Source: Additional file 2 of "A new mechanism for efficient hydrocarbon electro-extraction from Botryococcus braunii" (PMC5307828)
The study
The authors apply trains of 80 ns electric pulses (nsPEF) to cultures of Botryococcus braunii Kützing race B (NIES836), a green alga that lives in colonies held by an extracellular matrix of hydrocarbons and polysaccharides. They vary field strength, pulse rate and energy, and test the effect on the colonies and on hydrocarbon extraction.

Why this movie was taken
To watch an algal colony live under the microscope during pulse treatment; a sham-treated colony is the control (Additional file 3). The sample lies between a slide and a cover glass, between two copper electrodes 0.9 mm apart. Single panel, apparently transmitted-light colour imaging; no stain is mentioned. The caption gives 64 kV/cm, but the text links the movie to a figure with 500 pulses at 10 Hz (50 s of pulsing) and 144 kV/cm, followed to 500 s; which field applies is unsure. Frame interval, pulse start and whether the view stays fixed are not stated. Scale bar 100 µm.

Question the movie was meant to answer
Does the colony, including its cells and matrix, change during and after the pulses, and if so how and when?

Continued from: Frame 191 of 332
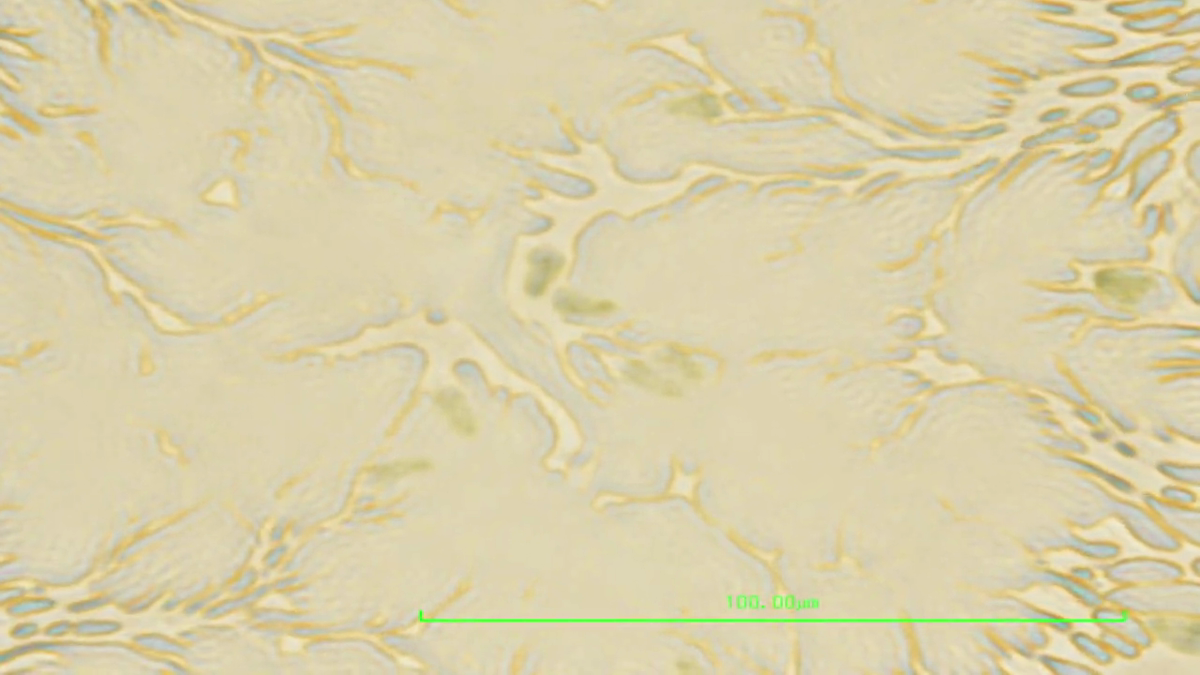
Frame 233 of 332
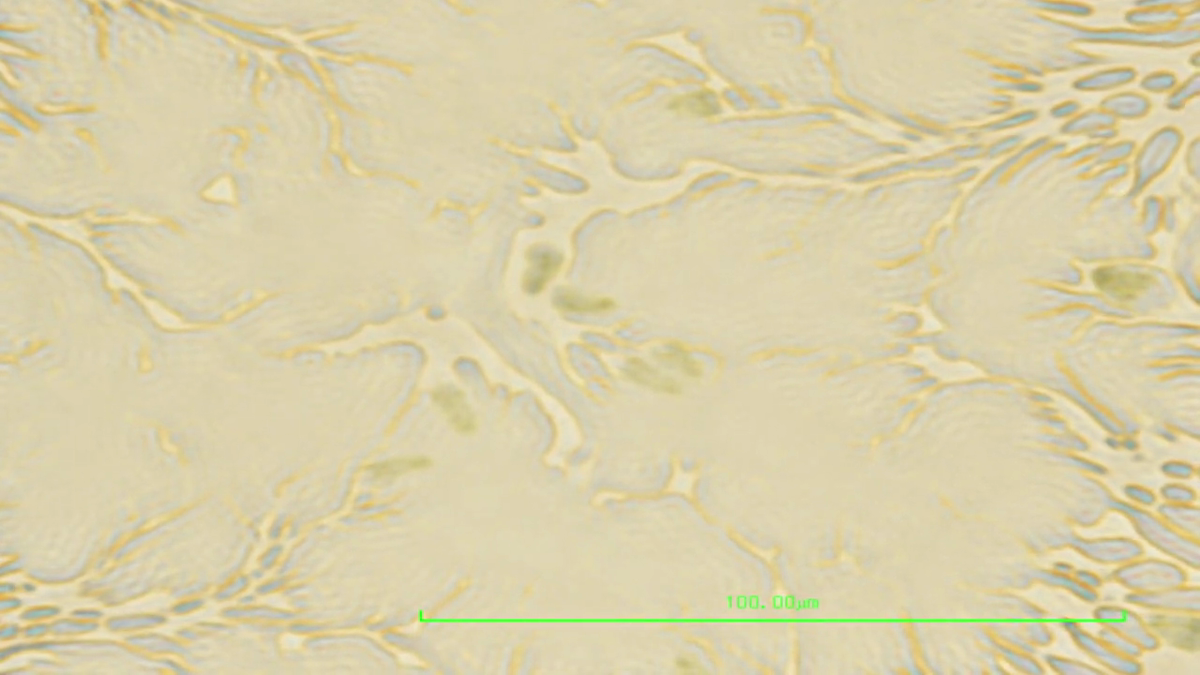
The flattened colony has settled into a stable film, and its loose fragments continue to rearrange, fuse and pinch off. The main lobes, bridge and central clear spaces hardly move, so there is no new large-scale spreading or recoil.

In the upper right cleft, a rounded body and the elongated one pressed against it merge between frames 197 and 198 into one large, pale body. It slides several micrometres outward by about frame 205 and seems to take in another neighbour near frame 213. A neighbouring elongated body becomes a teardrop whose narrow tail persists to the end. In the lower right cleft, the tip of a finger narrows at its neck from about frame 193 and is a separate oval by about frame 211, while small dark bodies drift outward. Merging on contact and necking of thin strands both point to a soft, oil-rich fluid shaped by surface tension. Other touching bodies stay apart, so a thin coating or water film may still delay fusion. Residual water flow probably moves them.

A few fine seams within lobes fade, perhaps closing, though a small focus drift could explain this. Trapped pigmented cells or remnants stay put and coloured, with no obvious pigment leakage.

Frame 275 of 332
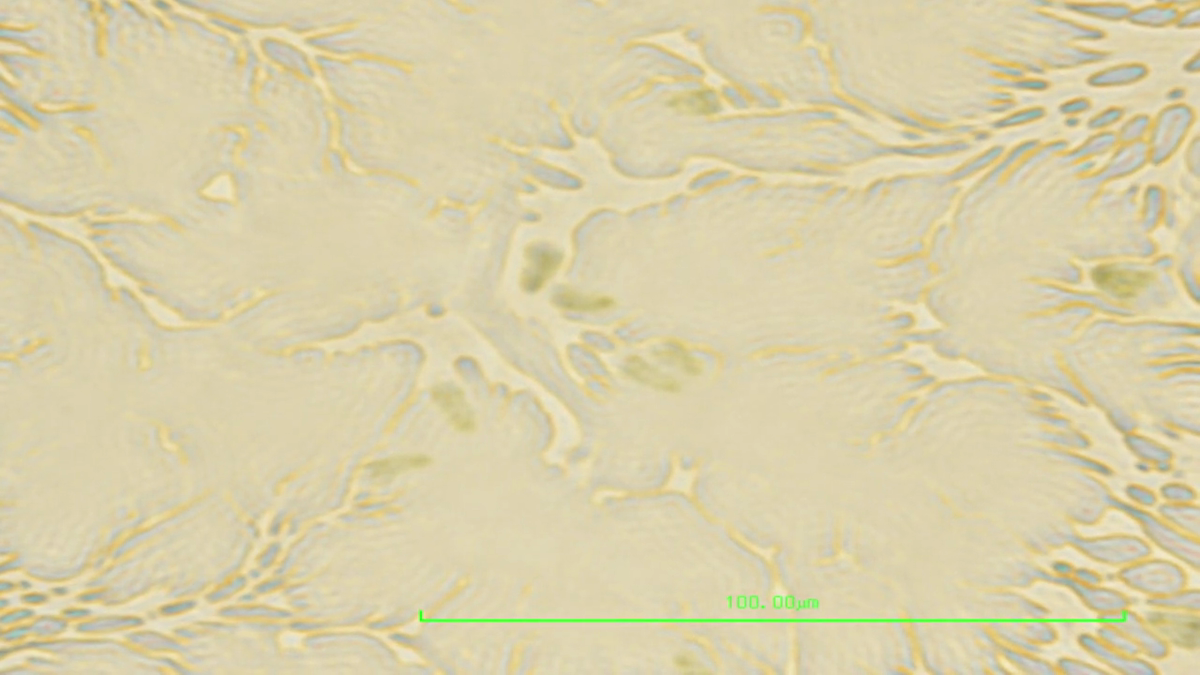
The flattened colony holds its overall shape while its loose bodies fuse and break free in a burst, mainly between frames 240 and 246. In the upper right cleft, several crowded bodies join between frames 241 and 242 into one large, irregular body. It then slides outward and leaves by about frame 275, which clears the channel. The teardrop's tail breaks at about frame 241, leaving small dark specks behind while the body becomes a rounded oblong. A long finger along the upper lobe has lost its outer part by about frame 244, leaving a short tip. Thin necks snapping and drops merging are both expected of an oil-rich fluid driven by surface tension. The main lobe edges barely move, so this is mostly a change among the fragments rather than another recoil of the film. In the lower right cleft, the small dark bodies are gone from their former place and an elongated body lies there.

A lens-shaped body also becomes distinct in the upper left cleft, perhaps newly pinched matrix, and the bridge shows as a faint band again, though focus may contribute.

Several bodies still touch without merging, so contact alone does not always break the film between them. Trapped pigmented cells or remnants keep their places and colour.

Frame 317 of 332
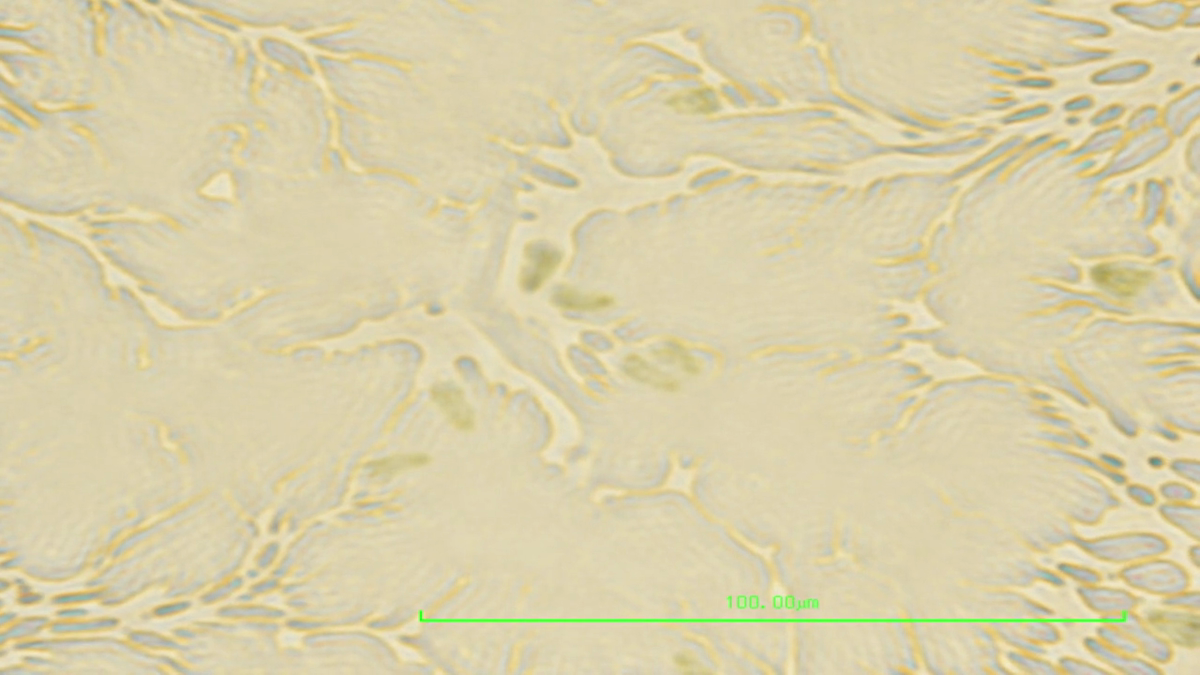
The flattened colony is still shedding and merging small pieces of matrix at its margins, although its large lobes, bridge and central spaces hold still. In the lower right cleft, a long, thin neck joins the upper lobe to a large elongated body. It breaks between frames 309 and 310: the lobe keeps a short, pointed stub, the body springs outward, and the clear space between them widens at once. Surface tension probably thins such necks until they snap.

Earlier, the tip of another finger separates as a short, elongated body between frames 303 and 305, and its neighbours drift outward by a few micrometres. A small, dark, round body that first sat against an elongated body stands free by about frame 304. A similar small body on the same neighbour is instead absorbed into it at about frame 287. Nearby, two small bodies that lay end to end form one elongated body by about frame 300. This is direct evidence of both pinching off and fusion, as expected of an oil-rich fluid, though the composition remains untested.

In the upper right cleft most touching bodies stay separate. Trapped pigmented cells or remnants stay put and coloured, so late shedding comes from the matrix margin with no visible pigment leakage.

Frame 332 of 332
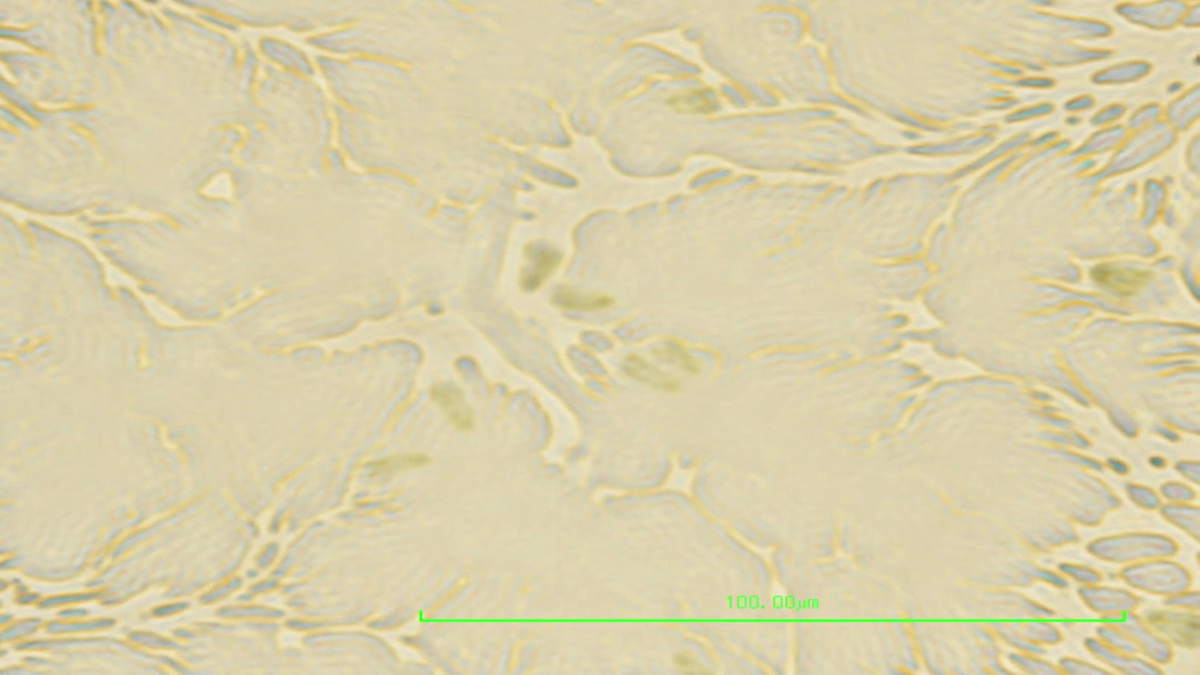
The flattened colony ends as an almost stationary film, with its last activity again being break-up at the outer margin. In the lower right cleft, a large, elongated body tapers to a point at the lobe edge. Between about frames 322 and 327 its tip draws in, leaving a smooth, free oval. As with the earlier teardrop, surface tension probably pulls in the tail of soft, oil-rich matrix once a thin attachment releases. Neighbouring bodies shift outward by only about a micrometre and stay separate.

The main lobes, bridge and trapped pigmented cells or remnants hold their places, with no visible pigment leakage.

Overall, the matrix spread, collapsed into a film, recoiled in steps and shed deformable fragments that split and sometimes fused. The sham-treated colony also flattens and sheds drops without pulses, and pressing under a cover glass is known to extrude hydrocarbon droplets (PMC3682974). Compression alone can therefore produce the main sequence here. The clearest difference is that flattening leaves the sham's pear-shaped, pigmented cells distinct, whereas few can be seen here. That could mean cell damage, but this colony already had many pale, hollow units at the start. The pulse timing and a matched colony are needed to assign the cause, and chemistry to call the fragments hydrocarbon.

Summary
Botryococcus cells share a cross-linked polymer matrix that holds the colony together and stores most of their liquid oil (in race B mainly botryococcenes; PMC3533583). Here the matrix yielded far more visibly than the pigmented bodies that could still be followed. Times are frame numbers, because the interval is not stated. From frames 1 to 84 the colony spread in all directions and its clusters thinned, while a central matrix bridge held. Between about frames 84 and 107 it collapsed into thin lobes, and cell and cup outlines vanished inside them. Spreading continued to about frame 121. The film then recoiled abruptly at frames 122, 128 and 135, re-spreading between these steps, and crept outward slightly until about frame 170. Afterwards the lobes were nearly still, while fragments in the clefts pinched off (frames 193–211, 303–305, 309–310, 322–327) and fused (frames 182–183, 197–198, 241–242). Squeezing between the glasses probably drove much of the flow; softening by the pulses may have helped.

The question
The movie answers this partly. The colony clearly changes: it is a cohesive cluster at frame 1, spread by frame 53, a sheet of lobes by frame 107 and a nearly stable film with loose fragments at frames 233 and 332. But the sham-treated colony also flattens, extends fingers and sheds drops, and cover-glass pressure is known to extrude hydrocarbon droplets from this alga (PMC3682974). Flattening and shedding are therefore not evidence of a pulse effect by themselves. Two differences remain: the sham keeps many distinct, pigmented cells after flattening, and it shows no recoil as abrupt as those at frames 122 and 135. The colonies were not matched, however. This one was larger and showed many hollow, pale units from frame 1, so neither difference can be assigned to the pulses. "During" and "after" pulsing cannot be separated without the pulse start, and membrane integrity cannot be seen.

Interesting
Few distinct pigmented bodies remain at frames 233 and 332, whereas flattened sham cells stay pear-shaped and coloured. Many units here may have been empty cups from the start, as the hollow margins at frame 1 suggest, or cells may have ruptured. I am confident of the contrast, not its cause. Chlorophyll autofluorescence with a membrane-integrity dye, followed from before pulsing in matched colonies, would test this.

Fragments behave like liquid drops: they neck, snap, round up and sometimes merge within one frame, yet others touch for many frames without merging. A thin surface layer, perhaps polysaccharide, or a water film may delay fusion. The mergers are fairly certain, the layer a guess. Nile red with a polysaccharide stain, and polysaccharide-digesting enzymes, could test it.

The bridge persists as a faint band to frame 332, although nearby clusters collapse. It may be a more heavily cross-linked linking strand. Its persistence is fairly clear, but it also bore little visible stretch. Raman imaging and micromanipulation could compare its composition and stiffness with the lobes.

